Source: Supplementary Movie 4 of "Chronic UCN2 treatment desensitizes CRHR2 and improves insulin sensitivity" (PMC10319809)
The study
The authors examine how UCN2, acting through the G protein-coupled receptor CRHR2, affects glucose handling and insulin signalling in mice, isolated muscle and cultured cells. In HEK293 cells they also follow the receptor and a fluorescently labelled ligand, FAM-UCN2.

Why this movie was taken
It belongs to a set of live confocal movies of HEK293 cells. Here the cells are transfected with human CRHR2 and, according to the legend, treated with saline instead of FAM-UCN2; companion movies show transfected or untransfected cells given FAM-UCN2. Blue is Hoechst (nuclei), red is LysoTracker (acidic compartments), and green is the FAM-UCN2 channel. Single merged panel, filmed over 24 h; no clock is printed and the frame interval is not stated. Scale bar 10 µm. The movie was identified from its caption and file order; the frames carry no treatment label, so the saline condition cannot be confirmed from them, and the source of any green signal is uncertain.

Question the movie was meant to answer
Is there signal in the green channel at the surface of or inside these cells over 24 h, and does it change?

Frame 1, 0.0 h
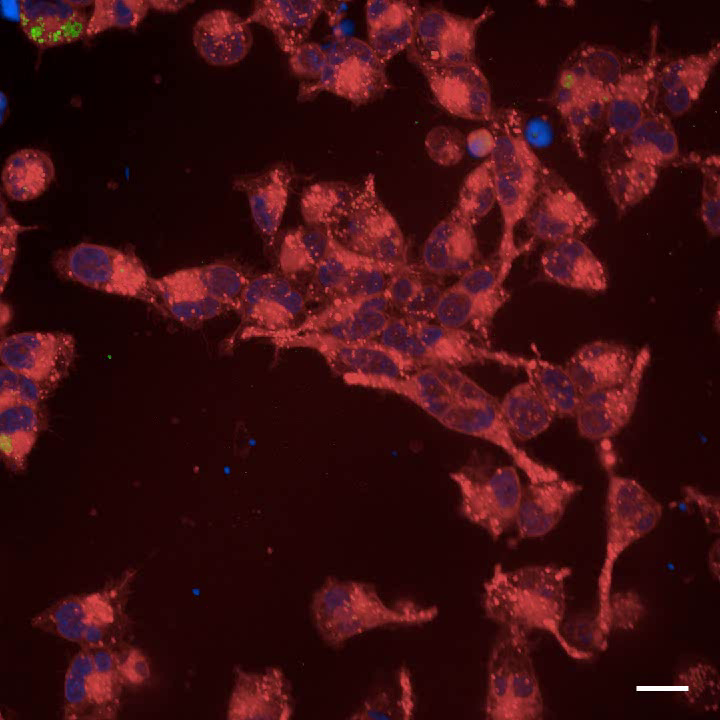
These HEK293 cells have been transfected to carry human CRHR2, a class B GPCR that normally waits at the plasma membrane for urocortin peptides. In related systems, bound UCN2 activates Gs and raises cAMP, then arrestins help draw receptor and ligand into endosomes, from which they can recycle or move on to lysosomes. The receptor itself has no label here, so FAM signal would be the only trace of ligand, first as a rim on the cell surface and later as puncta, perhaps overlapping LysoTracker. With saline, neither should appear, so the movie tests the background. The medium between cells is dark in the FAM channel, whereas all three companion movies given FAM-UCN2 begin with a speckled haze there, so the saline label fits.

At the start the cells are mostly healthy: they are attached in clusters and extend processes. Many nuclei are oval, but one large central nucleus is already deeply grooved and several cells, including two at the lower left, already hold lobed or paired nuclei. Acidic endosomes and lysosomes show as LysoTracker puncta, densest beside the nucleus, over a diffuse cytoplasmic haze that is probably partly nonspecific dye. A few rounded bodies with intense, compact Hoechst staining are probably dead or dying cells.

Almost no cell has FAM-channel signal. The exceptions are two rosettes and scattered vesicles in one cell at the upper edge and small patches in a few others. Being intracellular already and confined to so few cells, this is probably autofluorescent lysosomal material.

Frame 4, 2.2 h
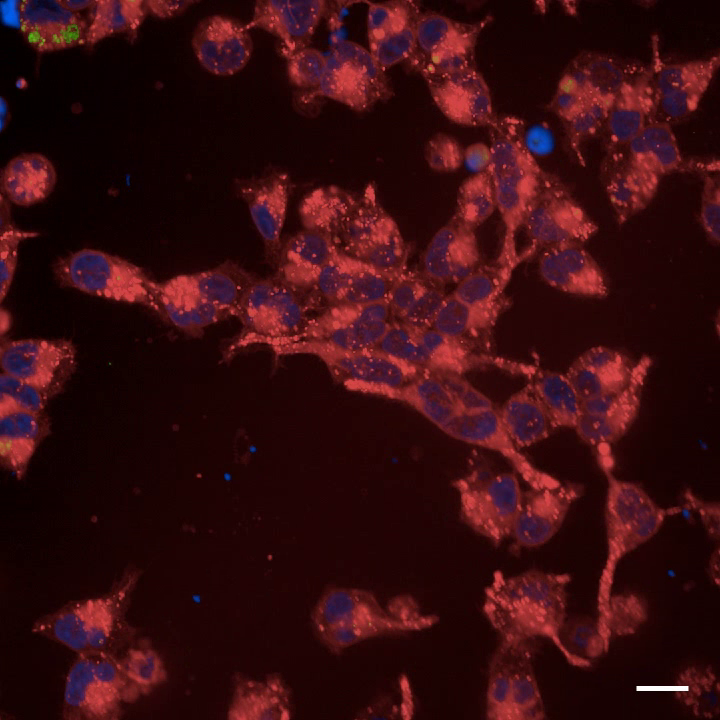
Over the first two hours the CRHR2-transfected cells show no sign of ligand capture. No FAM-channel rim forms on any plasma membrane, and no wave of new puncta spreads through the population. In a companion movie of CRHR2-transfected cells given FAM-UCN2, patchy surface rims are already clear at a similar age, so their absence here fits receptors without labelled ligand, though receptor expression cannot be checked. The cell that began with FAM-channel bodies still holds them beside its nucleus, slightly rearranged and about a fifth smaller and dimmer, while the few faint patches elsewhere stay weak, with one small spot now clearer in an upper cell. Signal that is confined and slowly fading favours autofluorescent lysosomal material, perhaps bleaching, over uptake.

The cells otherwise carry on with ordinary housekeeping. They keep their contacts and long processes, while one isolated cell below the main cluster gains a rounded bulge on its process. LysoTracker puncta look more separate in the central cluster, mainly because the cytoplasmic haze around them thins, with endolysosome movement probably contributing. Focus shifts over this interval, so an increase in lysosome number cannot be claimed.

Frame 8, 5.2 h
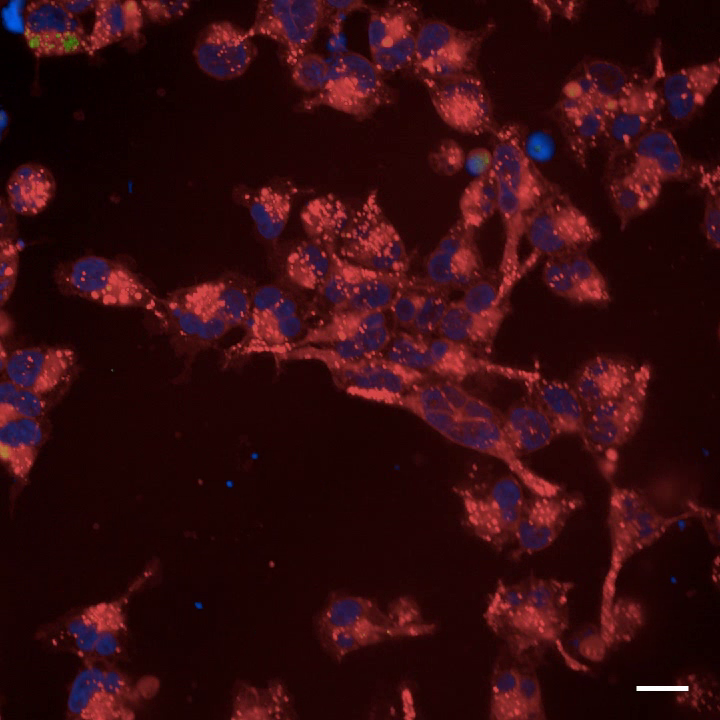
The acidic compartments now stand out as separate LysoTracker vesicles in many cells, especially those above the main cluster, chiefly because the diffuse cytoplasmic signal is draining away around them. Isolated vesicles keep a width of roughly 0.85 µm while their contrast over the cytoplasm rises, so apparent swelling at this moment is mostly focus and crowding. The loose dye is probably bleaching or leaving the cytoplasm while acidic lumens retain it; enhanced degradation cannot be inferred.

Several nuclei become more deeply lobed, clearly at the left end of the cluster, and the already two-lobed nucleus at the lower left gains a further lobe. No condensed mitotic chromosomes accompany this, so crowded vesicles may be indenting the envelope, or Hoechst and light exposure may be stressing the nuclei.

Still no FAM-channel rim appears on the cell surface. The original vesicle-bearing cell keeps its signal in two tighter, weaker clumps. One rounded Hoechst-bright cell loses LysoTracker signal as FAM-channel signal emerges in it, as expected if a dying cell loses acidity and becomes autofluorescent. The scarcity of such bodies, and overlap with LysoTracker elsewhere, argue against receptor-driven uptake.

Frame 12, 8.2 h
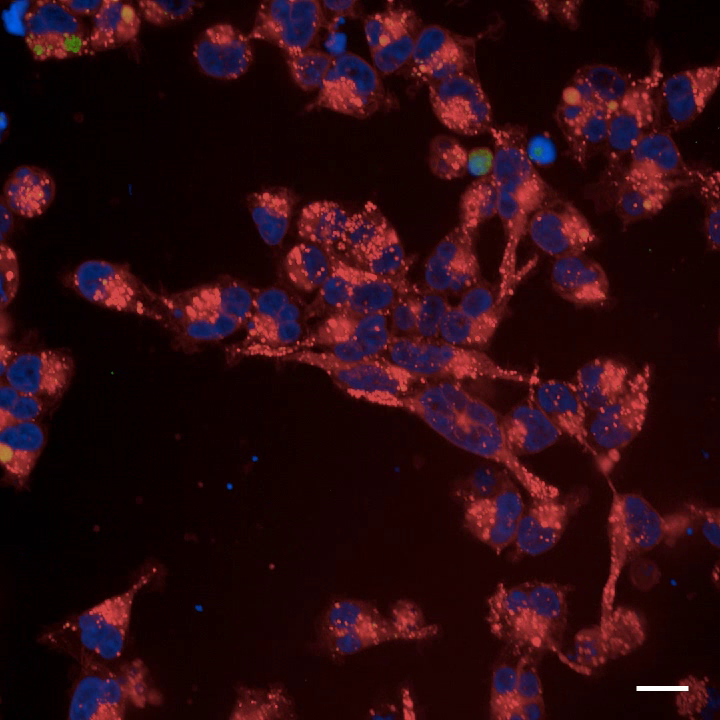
The CRHR2-transfected cells still show no ligand-uptake pattern after eight hours: no plasma membrane gains a FAM-channel rim, and only a few more isolated spots appear, nearly all on LysoTracker vesicles. The vesicle-bearing cell keeps its signal beside its nucleus, now mainly in one compact clump. FAM-channel signal spreads through more of the rounded Hoechst-bright body while its LysoTracker signal keeps falling, and a spot appears in its similar neighbour. These are probably dying cells or remnants that lose acidity as their autofluorescence rises, so receptor trafficking is a poor explanation.

Living cells keep discrete LysoTracker vesicles of unchanged size while the cytoplasmic haze thins further. Nuclei become brighter with Hoechst, and sharpen as focus shifts, especially near the end. Nuclear lobes persist at the left end of the cluster, and one large central nucleus keeps deep grooves that converge on its middle, probably cytoplasm-filled envelope folds. No mitotic figures are evident, so failed division cannot be traced here; dye or light stress may be slowing the cycle. Cells barely migrate, though one above the cluster draws in its fine projections.

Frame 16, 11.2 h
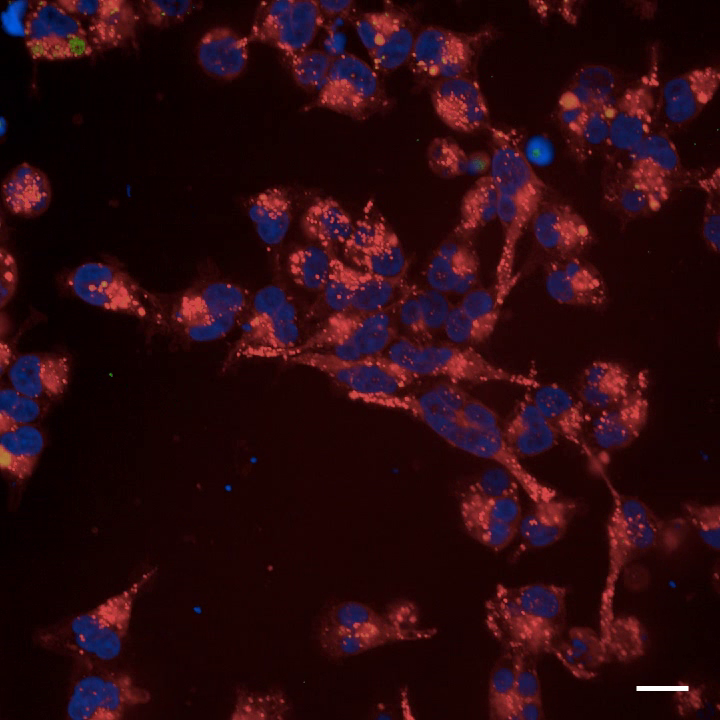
The living cells still show no ligand-capture pattern by eleven hours: no FAM-channel rim forms, and no population-wide puncta appear. A few spots that overlap LysoTracker become clearer, including one in a cell right of the cluster. Being isolated and late, they probably reflect autofluorescent material in lysosomes, or vesicles moving into focus, although the source remains unproven. The original vesicle-bearing cell keeps its clump.

The rounded Hoechst-bright body with FAM-channel signal shrinks and dims from hour to hour, most strongly near the end, while its neighbour stays bright. It may be a dying remnant breaking up, leaking or leaving focus. Receptor recycling is an unlikely explanation for a body that stands apart from living cells.

Nuclear deformation continues: an indented nucleus in a cell right of the cluster becomes two-lobed with a waist, and one in an isolated cell above it gains a notch, without visible chromosome condensation. Perinuclear vesicles lie against several of these nuclei, consistent with crowding, but Hoechst or light stress remains possible. The large grooved nucleus now shows broader lobes around a central cleft, partly through a focus change.

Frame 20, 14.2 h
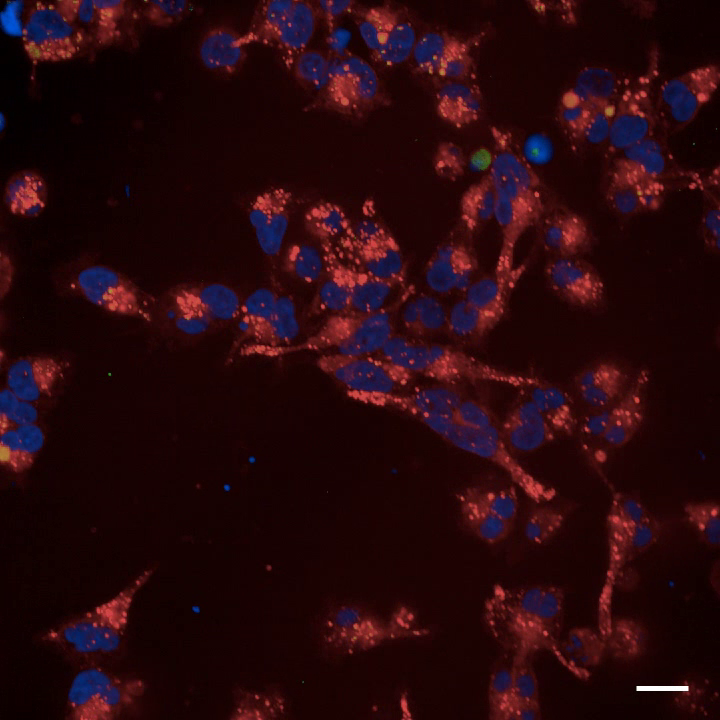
The CRHR2-transfected cells still show no ligand capture: no plasma membrane gains a FAM-channel rim, and the spots that slowly accumulate sit on LysoTracker vesicles in scattered cells. The FAM-bearing rounded body disappears, then returns within about 1 µm of its old place, with stronger FAM-channel signal and Hoechst confined to one side. That return shows it had not broken up; it is probably a dead remnant tilting or bobbing through the focal plane, and says little about receptor trafficking. The original vesicle-bearing cell's clump fades, partly returns, then fades again, so vesicle movement or focus is likelier than degradation.

Nuclear shape keeps changing in living cells. Near the left end of the cluster, one lobed nucleus now looks like separate large and small bodies, beside a tiny Hoechst-stained body that has lain there since about 5 h and may be a micronucleus or bleb; thin bridges could lie out of plane. In the isolated cell above the right of the cluster, the notched nucleus shows two lobes and then only one in plane, so some lobing depends on orientation. No mitotic condensation is seen. LysoTracker vesicles remain discrete, so acidification persists.

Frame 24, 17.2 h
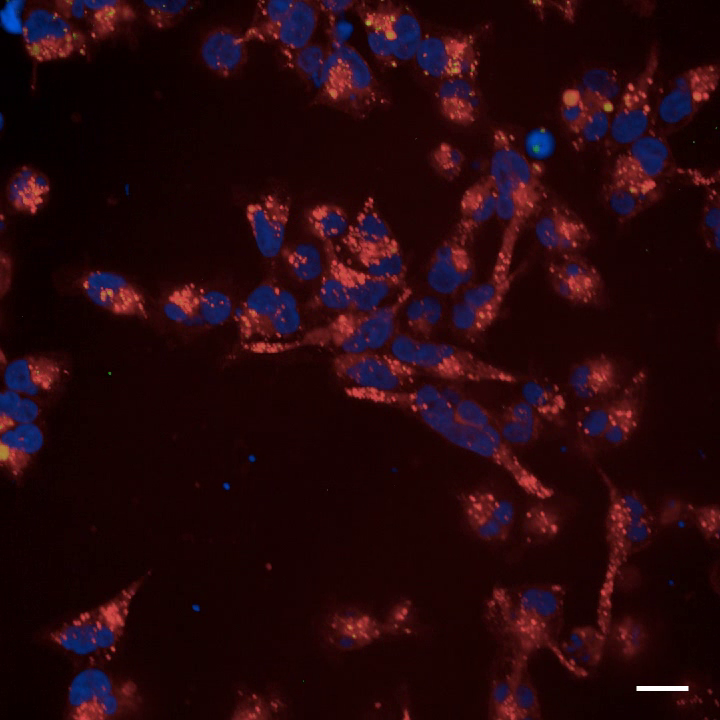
The CRHR2-transfected cells still show no ligand capture at 17 hours: no plasma membrane gains a FAM-channel rim, and new spots appear slowly and singly. One cell left of the cluster now has a clearer spot among its LysoTracker vesicles, and the original vesicle-bearing cell again shows several. Scattered signal already inside LysoTracker-positive vesicles fits autofluorescent lysosomal contents, or converted LysoTracker, better than uptake from the surface, though the source remains unproven.

The FAM-bearing dead remnant shrinks, then disappears. Since it vanished once before and came back in the same place, it has probably left the focal plane again rather than disintegrated. Its Hoechst-bright neighbour gains a second FAM-channel spot, which may reflect rotation or degradation.

In the group above the cluster, LysoTracker vesicles gather into denser perinuclear clumps and a dark gap opens, probably as cells pull apart or vesicles move inward. The separated nuclear bodies near the cluster's left end persist on either side of a lysosome-rich centre, while a notched nucleus nearby becomes smoother. Nuclear deformation therefore continues without visible mitotic condensation, but some of it depends on orientation.

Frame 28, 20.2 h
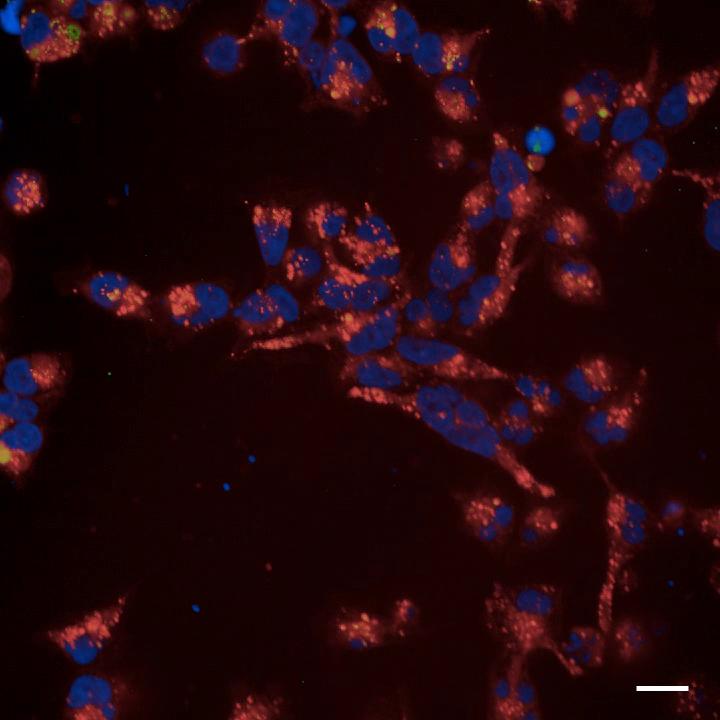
The CRHR2-transfected cells still gain no FAM-channel rim at 20 hours, but FAM-channel spots on LysoTracker vesicles become more numerous in many cells, including the central cluster. This slow rise inside lysosomes, without a surface phase, fits residue or converted dye better than ligand uptake. In the original vesicle-bearing cell, a ring of signal about 3 µm across becomes prominent between about 18.8 and 19.5 h and stays. It lies beside the nucleus where the faded clump had been, so the same compartment has probably returned to focus rather than new cargo arriving, although renewed filling cannot be excluded.

Nuclear shapes continue to change. In the central cluster, two rounded nuclear bodies come into view, but two already lay at this site earlier and blurred into one for a few hours, so this is not evidence of division or fission. Near the cluster's left end, the separated bodies I followed now read as one broad nucleus beside the lysosomes, so they were probably lobes joined out of plane, not fragments. The lower-left cell shortens its process as its lobed nucleus becomes more compact, probably reflecting cytoskeletal retraction or rotation.

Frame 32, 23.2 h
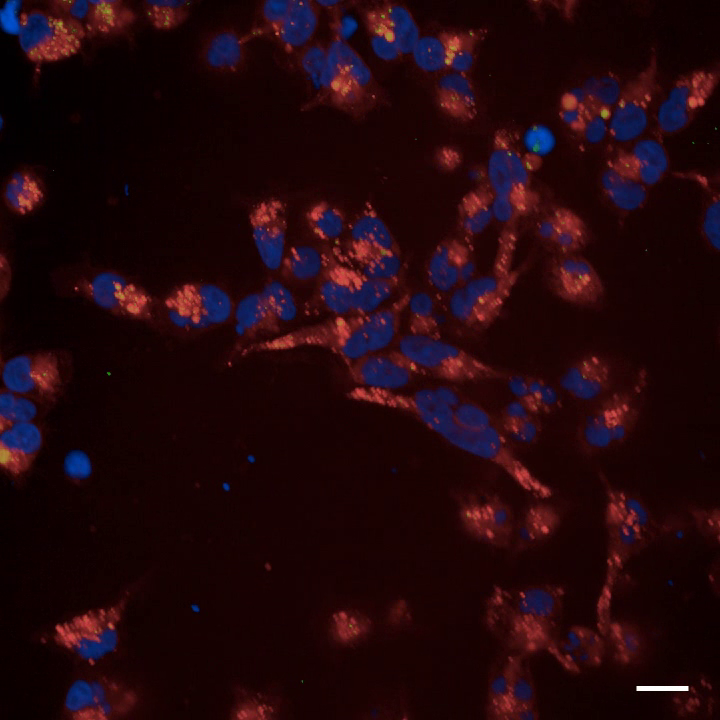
The CRHR2-transfected cells reach 23 hours without a ligand-uptake pattern: no plasma membrane gains a FAM-channel rim, and signal stays in scattered bodies, most of them on LysoTracker vesicles, most clearly in cells along the upper edge. This is what receptors without labelled ligand should look like, although receptor expression cannot be verified here. The ring in the original vesicle-bearing cell persists until about 22.5 h and then dims to a few granules as the whole field loses sharpness, so the vesicles have probably left focus rather than been emptied.

The FAM-bearing dead remnant comes back beside its Hoechst-bright neighbour at about 21 to 22 h, at its old site to within about 2 µm, then vanishes, as expected of a stationary body moving through focus. True drift does occur elsewhere: another compact Hoechst-bright body arrives in empty space at 22.5 h and shifts about 5 µm by the next image, so it is probably a loose dead cell.

In the living cells, lysosomes remain acidic and clumped beside nuclei. A small Hoechst-stained body that has accompanied one lobed nucleus at the cluster's left end since about 8 h now appears joined to it as a bud, which suggests a long-lived bleb or micronucleus rather than a new one.

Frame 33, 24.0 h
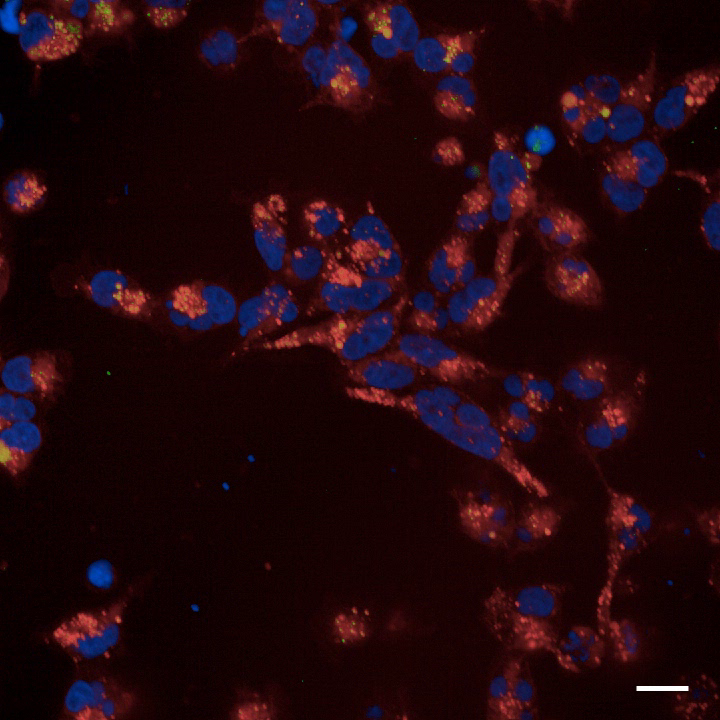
The CRHR2-transfected cells finish 24 hours with no ligand-capture pattern: no plasma membrane carries a FAM-channel rim, and signal remains in scattered bodies, nearly all on LysoTracker vesicles. More spots are resolved in the upper-left cell and across the field than an hour before, and nuclei and vesicles sharpen too, so focus explains part of this last step. This is the background expected without labelled ligand, and it shows that isolated lysosomal spots alone would be weak evidence of uptake in the companion movies.

The compact Hoechst-bright body travels about 20 µm across empty space to just above the lower-left cell, while attached cells barely move. It is therefore probably a loose dead cell carried by the medium. The dim FAM-bearing remnant is again visible beside its Hoechst-bright neighbour, at the same site as before, which fits refocusing.

Living cells retain acidic, clustered lysosomes. At the cluster's left end, the nuclear bud persists, and the small body that has come and gone beside the neighbouring lobed nucleus since about 5 h is in view again. Both look like lasting blebs or micronuclei, so they do not show that envelope deformation is still advancing.

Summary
CRHR2 is a Gs-coupled receptor. In related systems, bound UCN2 draws it from the plasma membrane into endosomes, some of which mature into lysosomes. Here the receptor is unlabelled, so only FAM signal could reveal ligand.

No cell gains a FAM-channel rim in any image. At 0 h, signal is confined to vesicle-like bodies in one upper-edge cell and patches in a few others. That cell's signal fades and later returns at one site, probably through focus. Elsewhere, small spots on LysoTracker vesicles rise from about 10 in the first hours to about 40 by 14.2 h and 70 to 130 from 19.5 h onward.

Meanwhile, the LysoTracker haze drains from the cytoplasm, so vesicles of unchanged width (about 0.85 µm) stand out and later clump beside nuclei. Hoechst signal in living nuclei strengthens. Many nuclei, some lobed or grooved from the start, become more lobed without recognisable mitosis. Attached cells mostly stay in place. One dead remnant loses LysoTracker signal as it gains FAM-channel signal, then passes in and out of focus at one site, while another compact dead body drifts.

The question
Largely answered. There is no plasma-membrane FAM rim at any time, while intracellular signal is present from 0 h and increases late. The companion movies give the contrast: CRHR2-transfected cells given FAM-UCN2 show surface rims within hours, then many more lysosomal spots than here; untransfected cells given FAM-UCN2 lack clear rims and end with about as many bright spots as these cells. The cell-free medium stays almost free of FAM speckle here, but is speckled at the start of all three companions, so the saline label is credible. Receptor expression and matched display settings cannot be verified, and a weak rim could fall below detection. Uptake claims therefore need surface signal, or lysosomal signal well above this rising background.

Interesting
1. Late FAM-channel signal in lysosomes could be lipofuscin-like residue, or LysoTracker Red photoconverted to a green-emitting form, which has been reported (cited in PMC11543600). The average LysoTracker-channel signal falls by over 40% as the spots appear, which fits conversion but also bleaching. The increase exceeds what focus explains, since late images of similar sharpness to early ones hold several times more spots; its cause is open. Spectral scans, cells without LysoTracker and varied light doses would separate these.

2. Nuclei become more lobed without visible mitosis for 24 h, although HEK293 cells usually divide about daily. The movie holds 25 distinct images, so roughly hourly sampling should catch many divisions. Low Hoechst doses can slow proliferation in other cells (PMC11468280), so Hoechst or light stress may contribute, as may lysosome crowding. Lobed nuclei also occur in CRHR2-transfected cells given FAM-UCN2, and grooved ones in untransfected cells, so they are not special to saline. Imaging without Hoechst, with a lamin marker and a cell-cycle reporter, would test this.

3. Lysosomes become distinct and cluster beside nuclei as the haze weakens, without measurable widening of isolated vesicles. Dye loss from the cytoplasm explains the contrast; stress-induced inward transport or cell retraction could explain the clustering. LAMP1 labelling with pulsed rather than continuous LysoTracker, plus dynein inhibition, would distinguish dye redistribution from transport.

